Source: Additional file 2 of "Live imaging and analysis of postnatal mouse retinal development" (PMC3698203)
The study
The authors set up a CO2-independent culture and imaging chamber for explanted newborn mouse retinas, so that fluorescently labelled retinal cells can be filmed by 2-photon or confocal microscopy and their nuclei tracked.

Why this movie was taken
It is the high time resolution recording of nuclei in control tissue. Postnatal day 0 retinas were electroporated with CMV:H2B-GFP, a histone-GFP fusion that labels nuclei of transfected cells only (white on black, single channel), cultured for about 20 h, embedded in agarose and filmed by 2-photon microscopy. Z-stacks were taken every 3 min; 68 frames would span about 3.4 h. Explants were generally viewed at a folded edge, which gives a cross-sectional view with the apical-basal axis of the retina lying in the image plane. Single panel; no clock, scale bar or labels in the first and last frames, so which side is apical is not marked. Whether frames are projections or single planes is not stated.

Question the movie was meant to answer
What can be seen of the position and shape of individual labelled nuclei over time when sampled every few minutes?

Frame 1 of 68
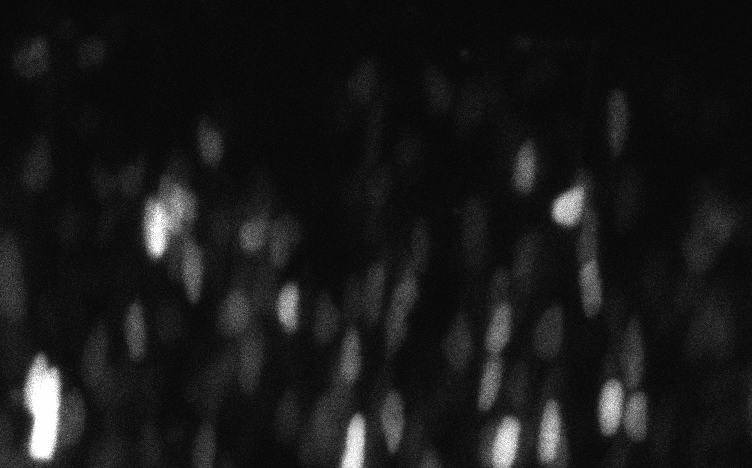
The newborn mouse retina is still a growing neuroepithelium. Its progenitors stretch from the apical surface toward the basal side, and their nuclei are crowded at many depths of the neuroblastic layer. In other work, these nuclei shuttle with the cell cycle: they replicate DNA on the basal side of the layer, move apically, round up and divide at the apical surface, then drift back, while newborn neurons leave the cycle and migrate to their own layer. H2B-GFP rides on chromatin, so it reports nuclear position, shape and, if cells divide, chromosome condensation, but only in transfected cells; their neighbours fill the dark gaps unseen. Sampling every 3 min should separate steady runs from back-and-forth jostling, though not say what drives either.

At the start, most labelled nuclei are slim ellipsoids sharing one long axis, as expected of nuclei squeezed into narrow radial cells, so this axis is probably apical-basal. They are staggered in depth and become sparse toward one side. That side is very probably apical: in the study's 24 h recording, whose closing frames match this field, nuclei travel that way, round up and divide there. A few nuclei are rounder, and one bright nucleus is teardrop-shaped and tilted, perhaps deforming as it moves. I see no clear metaphase plate or separating chromatid pair, so most are probably in interphase or postmitotic. Brightness differences probably reflect plasmid dose, expression and depth more than cell state.

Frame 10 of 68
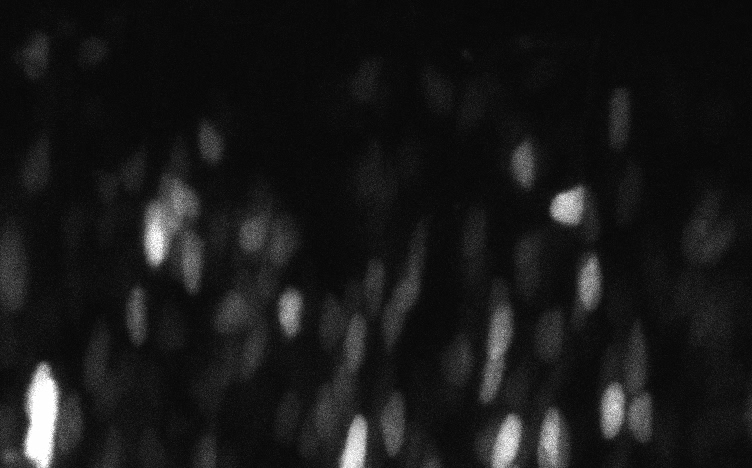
Over these 27 minutes, nuclei mostly hold their depth and make small moves along their long axes, each on its own course. In one cluster, a bright nucleus slips away from the sparsely labelled side while the slim nucleus beside it shifts slightly the other way. A third, deeper in the dense zone, stays put at first, then advances about a quarter of its length toward the sparse side in the last few frames. Opposite, uneven moves among neighbours rule out tissue drift as the sole cause. They fit nuclei sliding inside separate radial cells, but active transport cannot yet be told from displacement by crowded, unlabelled neighbours.

Two nuclei that were staggered end to end now nearly merge in outline, probably by closing up or overlapping in depth rather than fusing. The teardrop-shaped nucleus becomes blunter with almost no net travel, so its shape need not reflect migration as I suggested; local squeezing is possible. No labelled nucleus visibly divides.

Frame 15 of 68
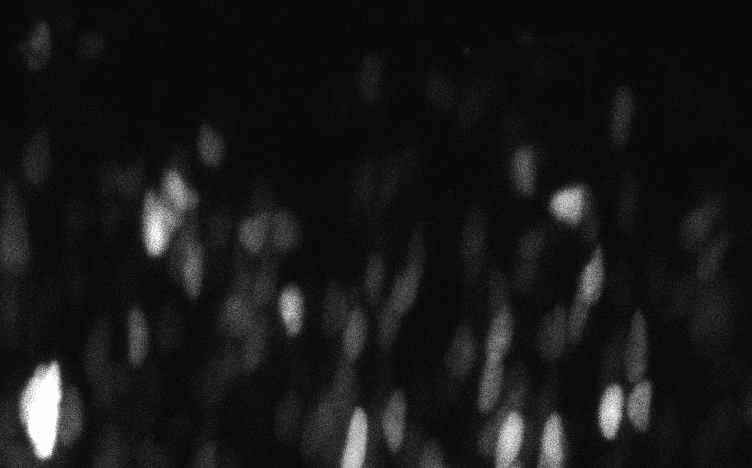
Nuclei continue to slide independently along the radial axis, and some of this now looks like back-and-forth jostling. One slim nucleus moves away from the sparse side by about two-fifths of its length over these 15 minutes, mostly in the last 6. It is probably the one that had just advanced, so it has given back all of that gain. The bright nucleus in the cluster nearby moves a shorter distance the other way, also reversing its last move. Both fit displacement by crowded neighbours better than sustained motor-driven runs.

A large, dim nucleus at the edge of the view behaves differently: it jumps by about a third of its length toward the sparse side, almost all within 3 minutes, while the labelled nucleus ahead of it shifts far less. That could be a pull from inside the cell or a sudden release from crowding.

The brightest profile, deep in the dense zone, broadens within about 3 minutes, stays broad and ends with a notched tip. It is probably two overlapping nuclei slipping alongside each other, though saturated signal hides any boundary. Below the teardrop-shaped nucleus, another becomes narrower and more tapered, as if squeezing through a tight gap. A faint rounded patch resolves into two elongated nuclei, probably separating neighbours; without visible condensed chromosomes, I would not call it division.

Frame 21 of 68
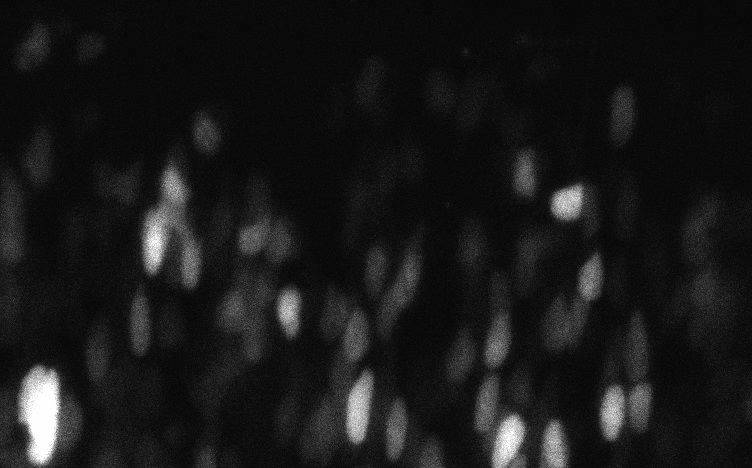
Crowded nuclei keep trading places along the radial axis, and one now makes the longest, most consistent run of this interval. In the dense zone, a bright nucleus that began partly out of view moves about half its length toward the sparse side in 18 minutes. It advances in every frame, fastest in the last 6 minutes, while a slim neighbour shifts slightly the opposite way. Persistence favours active transport, but one-way pushing by unseen neighbours could do the same.

In the upper cluster, by contrast, the bright nucleus goes back away from the sparse side, which strengthens the case for jostling there. Two nuclei lying end to end pull apart until a gap opens, so they were separate cells in contact or overlap. The brightest profile becomes blunt and two-lobed, supporting two nuclei slipping past each other. The tapered nucleus below the teardrop-shaped one now looks short, so some of its earlier narrow tail probably belonged to a dimmer neighbour. I still see no division.

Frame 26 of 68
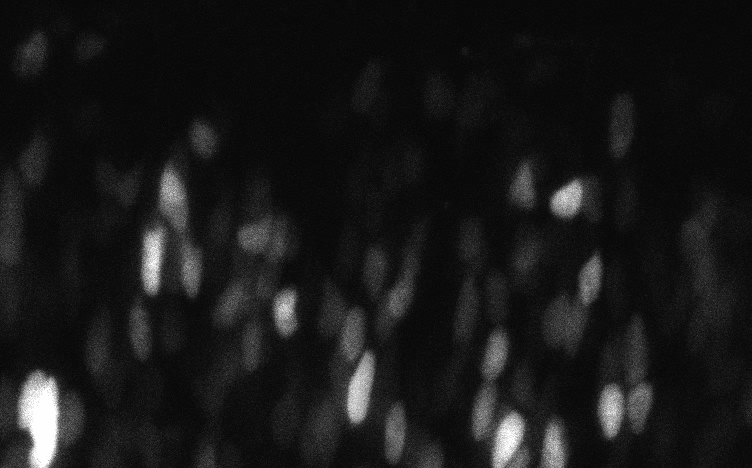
One deep nucleus now makes the best candidate for an active run so far. A faint oval nucleus in the dense zone barely moves for 6 minutes, then slides toward the sparse side by most of its own length in about 9 minutes, becoming slimmer and longer. If that side is apical, as I think, progenitors in G2 make directed runs like this in the zebrafish retina (PMC2791877), but so do postmitotic photoreceptors in the neonatal mouse retina, using dynein (PMC8356022). Without a cell-cycle or lineage marker the cell's identity remains a guess; overlap with another dim nucleus is also possible.

The bright deep nucleus that probably made the previous long run surges for about 3 minutes, then nearly stalls with its tip against the nucleus ahead, so crowding may be limiting it. Meanwhile, several nuclei nearer the sparse side, including the upper cluster, shift the opposite way, and one very faint, slender nucleus between them and the dense zone appears to descend by more than half its length. This countermovement fits displacement within packed tissue.

A bright mid-depth nucleus develops an indented flank in the last few minutes, perhaps pressed by an unlabelled neighbour. No division is visible.

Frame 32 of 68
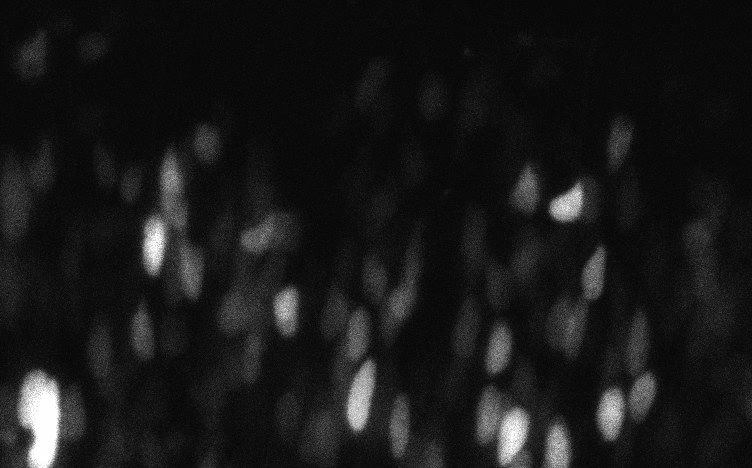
Reversals are common in this interval, so many crowded nuclei seem to be jostling, but one keeps climbing. The large, dim nucleus at the edge of the view slides toward the sparse side by about two-fifths of its length and comes alongside a smaller nucleus that stays put. It has held or advanced since it first jumped, so it now looks more directed than its neighbours. By contrast, the faint dense-zone nucleus that made the last fast run slips back by almost a third of its length.

The bright nucleus in the upper cluster barely moves for 9 minutes, shifts about a quarter of its length toward the sparse side over the next 6, then pauses. This is another change of direction, as expected if neighbours push it to and fro. The deep bright nucleus that had stalled backs away from the one ahead, opening a gap, then recovers part of the distance, so contact with that nucleus alone no longer explains its stall.

The mid-depth nucleus loses its indented flank within about 9-15 minutes at nearly the same depth, consistent with elastic recovery once local pressure eased. The tilted teardrop nucleus becomes concave on one side without travelling, probably moulded by an unseen neighbour.

Near the sparse side, a faint V-shaped patch resolves into two small nuclei; these could be separating neighbours, and without visible condensed chromosomes I cannot call it division.

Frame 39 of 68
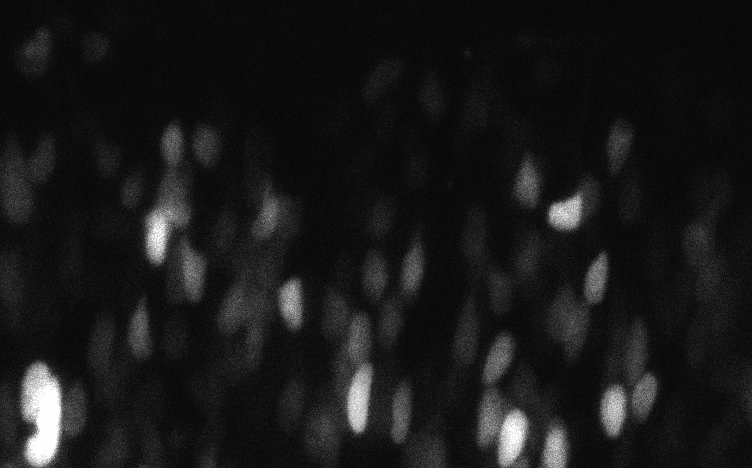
A small oval nucleus makes the fastest move of this interval. It slides out of the long profile in the upper cluster toward the sparse side by more than half its length over about 18 minutes, quickest in the first 6, and leaves a dim body behind. The long profile was therefore two overlapping nuclei. Either an internal pull or squeezing from the crowded cluster could have sent the oval forward. The cluster's bright nucleus advances only slightly and its slim neighbour stays put, so the move belongs to that one cell.

The slim mid-depth streak also resolves into two nuclei: the brighter advances about half its length toward the sparse side over 21 minutes, in small steps, while a dimmer one stays behind. It lies apart from the nucleus I proposed as an active run, which has mostly held its position since slipping back. The large nucleus at the edge of the view edges onward.

A faint, obliquely lying nucleus swings into line with the radial axis, mostly late in the interval, perhaps as lateral space closes. The tilted teardrop nucleus grows more deeply concave, fitting sustained local pressure. The mid-depth nucleus is briefly indented again, then recovers and narrows as it edges toward the sparse side. No division is visible.

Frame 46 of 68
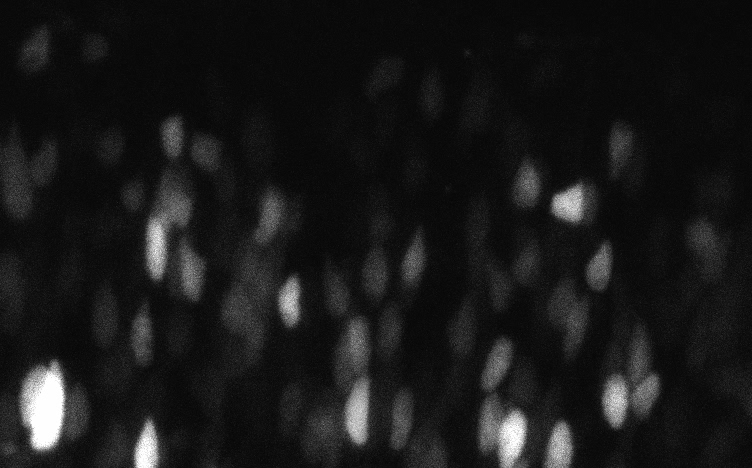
A newly visible deep nucleus makes the clearest one-way run of this interval. It enters from beyond the deep edge of the view and slides toward the sparse side by more than half its length in about 18 minutes, with a brief near-pause midway. Its path could reflect active transport, but unseen neighbours behind it might also push. A dimmer slim nucleus ahead shifts slightly the opposite way, as does the upper cluster's bright nucleus, which also lengthens and reverses its last small advance. Another bright deep nucleus creeps toward the sparse side, then backs away, so jostling continues.

The brightest profile loses its notch and becomes shorter as its deeper part advances, leaving the two lobes nearly side by side. This strengthens the case for two nuclei slipping past each other. The tilted teardrop nucleus fills out its concave flank with little travel, probably because local pressure eased, though rotation could contribute. No division is visible.

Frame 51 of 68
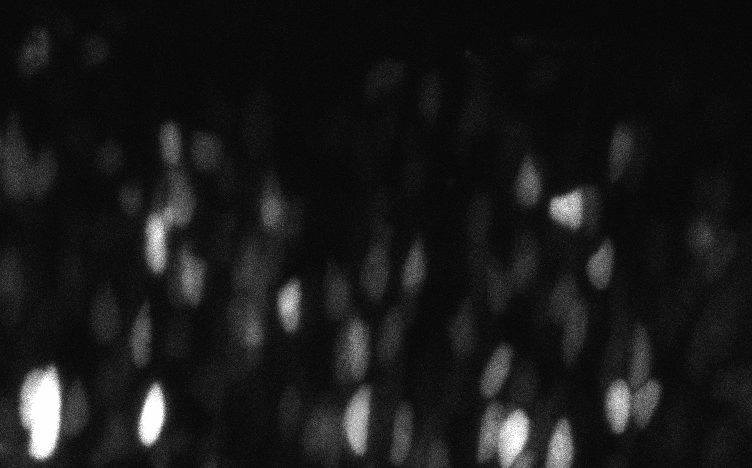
The deep nucleus that entered during the last interval extends its run, then stops. It slides toward the sparse side by about two-thirds of its length in about 9 minutes, coming fully into view, and holds still for the next 6. Adding the earlier leg, its tip has covered almost one and a half nuclear lengths with no clear reversal, so it is a good candidate for active transport. A progenitor in G2 or a postmitotic photoreceptor could move this way; in other work, photoreceptor nuclei in the neonatal mouse retina make fast dynein-driven apical runs (PMC8356022). It halts just short of the slim nucleus ahead, which barely moves. That could mean a crowded path, a motor that has switched off or simply an exhausted push from behind.

The large nucleus at the edge of the view also gains about a quarter of its length toward the sparse side. Around them, neighbours keep jostling. One lobe of the brightest profile pokes forward as a pointed tip for about 9 minutes, then retreats. The upper cluster's bright nucleus slips slightly deeper and back, while two nuclei in the dense zone settle away from the sparse side. A leaning mid-depth nucleus straightens and tapers as it edges toward the sparse side, probably conforming to its radial cell.

A compact brighter spot within a dim patch is probably overlap; no division is visible.

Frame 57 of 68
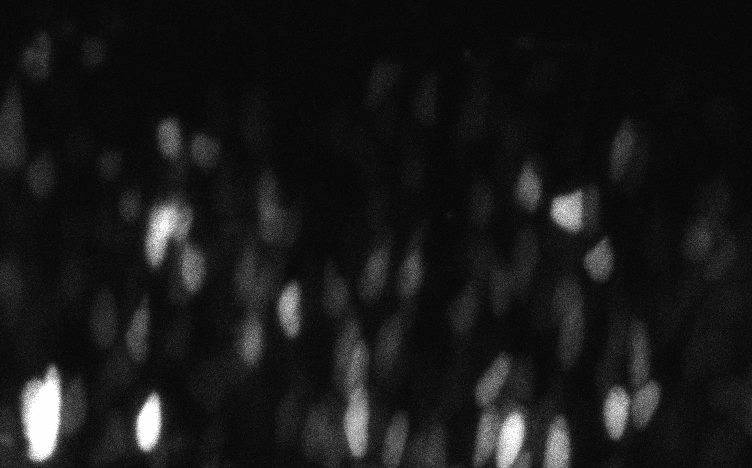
Most nuclei keep making short, opposing moves, but the large nucleus at the edge of the view speeds up. Tapered at its leading end, it advances toward the sparse side by almost half its length in 18 minutes, leaving a rounder neighbour behind. Over the recording it has probably now climbed about two of its own lengths, in steps and pauses but with almost no backward movement. That persistence favours active transport, although a succession of pushes remains possible.

In the upper cluster, the bright nucleus dips deeper for about 6 minutes, then slides about a quarter of its length toward the sparse side. Its leading end tilts onto the dim nucleus ahead, giving a hooked profile; probably they are overlapping and slipping past each other.

The brightest profile's two lobes move oppositely: one advances for about 6 minutes, then sinks as the other pokes forward, strong support for two nuclei. The deep nucleus that probably made the earlier run slips back slightly, then holds, so its advance was not fully locked in.

A dense-zone profile resolves into two slim nuclei side by side, without condensed chromosomes to suggest division.

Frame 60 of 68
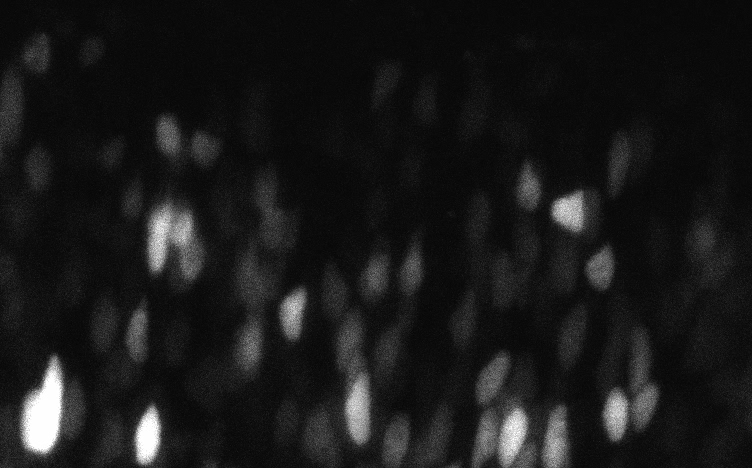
The large nucleus at the edge of the view keeps running toward the sparse side, gaining about another third of its length in these 9 minutes, at least as fast as before. If that side is apical, it is nearing the end of its path, yet it stays elongated rather than rounding up.

Neighbouring nuclei in the upper cluster slide past one another, so the earlier hook was overlap, as suspected. Over 9 minutes it resolves into two slender nuclei side by side: the bright one slips slightly deeper, while its companion becomes distinct and brighter, mostly in the last 3 minutes. The slim neighbour edges toward the sparse side and tucks against that companion, so the brightening may be overlap or a depth shift. Neither has condensed chromatin, so I would not call them daughters.

Deeper, a slim nucleus advances steadily toward the sparse side by about a fifth of its length, as a dimmer one ahead shifts the other way. A nearby bright nucleus moves slightly forward, then retreats, mainly in the last 3 minutes. In the brightest profile, one lobe advances to a long point while the other sinks, continuing their exchange. The bright mid-depth nucleus tilts and becomes wedge-shaped with little travel, probably squeezed by unlabelled cells.

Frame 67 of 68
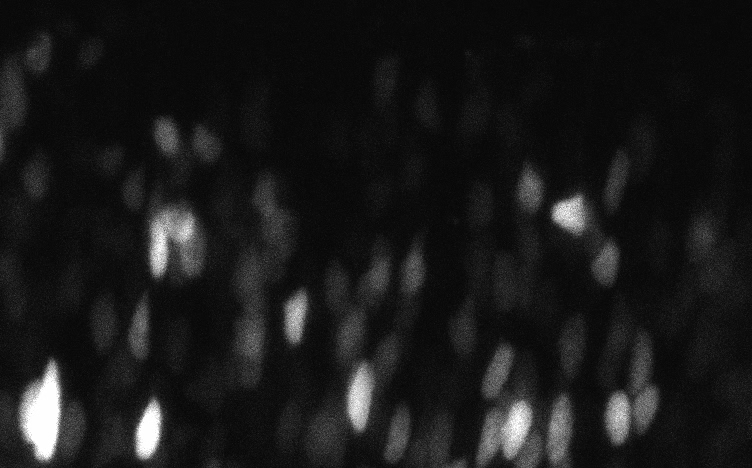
Neighbouring nuclei keep sliding in opposite directions, so independent movement in packed radial cells remains the main behaviour. The large nucleus at the edge of the view gains about another quarter of its length toward the sparse side, then stops almost level with the outermost labelled nuclei on that side. It has probably climbed more than two of its lengths since the start, the longest journey here, but it does not round up or condense its chromatin, so whether it is a progenitor about to divide or a postmitotic cell stays open.

A bright deep nucleus advances steadily toward the sparse side by about a fifth of its length in 21 minutes, while a slim one nearer that side sinks by about a quarter, mostly within 9 minutes. Another bright deep nucleus surges forward, then loses part of its gain, more like jostling.

In the upper cluster, the bright nucleus sinks slightly as its slim neighbour moves the other way; both then mostly hold, overlapping with the companion in an arch. The brightest profile's long lobe advances for about 6 minutes, then sinks, continuing its exchange.

The wedge-shaped mid-depth nucleus straightens into an ellipsoid at almost the same depth, so its deformation was reversible, probably as local pressure eased. A nearby oval lengthens and dims, perhaps two overlapping nuclei separating. No condensed plate or chromatid pair indicates division.

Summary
Progenitors and newborn neurons of the newborn retina pack their nuclei into narrow radial cells, so nuclei move mainly along one axis. H2B-GFP shows only the transfected ones among unseen neighbours. The sparsely labelled side is very probably apical: in the study's 24 h recording, which appears to close on this same field, nuclei round up and divide there. Over about 3.3 h, most nuclei stayed near their starting depth and made short, independent, often opposing moves; this argues against tissue drift as the sole cause. The upper cluster's bright nucleus reversed repeatedly and ended close to its starting depth. A few nuclei made longer runs apically. A large nucleus at the edge of the view probably climbed more than two of its own lengths, in steps, and stopped near the outermost labelled nuclei without rounding up. One deep nucleus moved about a full length at roughly 42–72 min, then gave back a third within about 12 min. Another moved almost one and a half lengths at roughly 117–144 min, stopped, and by 198 min had slipped back about a quarter. Motors or pushing neighbours could drive such runs. Nuclei also deformed reversibly, as expected under changing local pressure. No condensed plate or separating chromatid pair was seen, so the link to the cell cycle remains untested.

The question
Partly answered. Sampling every 3 min shows that individual nuclei move radially on separate courses, mixing pauses, reversals and occasional sustained runs (frames 15–25, 40–49 and, at the edge of the view, 51–61). It also shows shape changing without much travel: the mid-depth nucleus indents and recovers (frames 26–32), becomes wedge-shaped and straightens (frames 60–67), and the tilted teardrop nucleus becomes concave and refills (frames 32–46). Overlap makes some apparent shape changes unreliable, especially in the brightest profile and upper cluster. Because no mitosis was seen and no marker reports cell state, the movie cannot say which moves belong to the cell cycle or what drives them.

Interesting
1. The long apical runs end differently: the edge nucleus keeps its gain, while the deep ones partly slide back. In the neonatal mouse retina, postmitotic photoreceptor nuclei also make fast dynein-driven apical runs and then move back more slowly, probably pushed by neighbours (PMC8356022), so an apical run alone does not identify a progenitor in G2. The movements are fairly certain, the cells and causes are not. Acutely inhibiting dynein or myosin II, with a cell-cycle reporter, a photoreceptor reporter and a membrane label, could separate these.

2. The teardrop nucleus stays tilted across the radial axis and repeatedly changes shape with little net travel. It may sit in a differently shaped, perhaps postmitotic cell, or be wedged by neighbours. The tilt is clear, its identity is a guess. Cytoplasmic labelling and staining for lineage and proliferation markers after filming would help.

3. The brightest profile probably contains two nuclei that keep exchanging position yet stay together to the end. They could be sisters sharing a high plasmid dose, or chance neighbours. I am fairly confident of two nuclei, but not of kinship, as saturation hides their boundary. Lower-gain z-stacks and multicolour clonal labelling could test this.

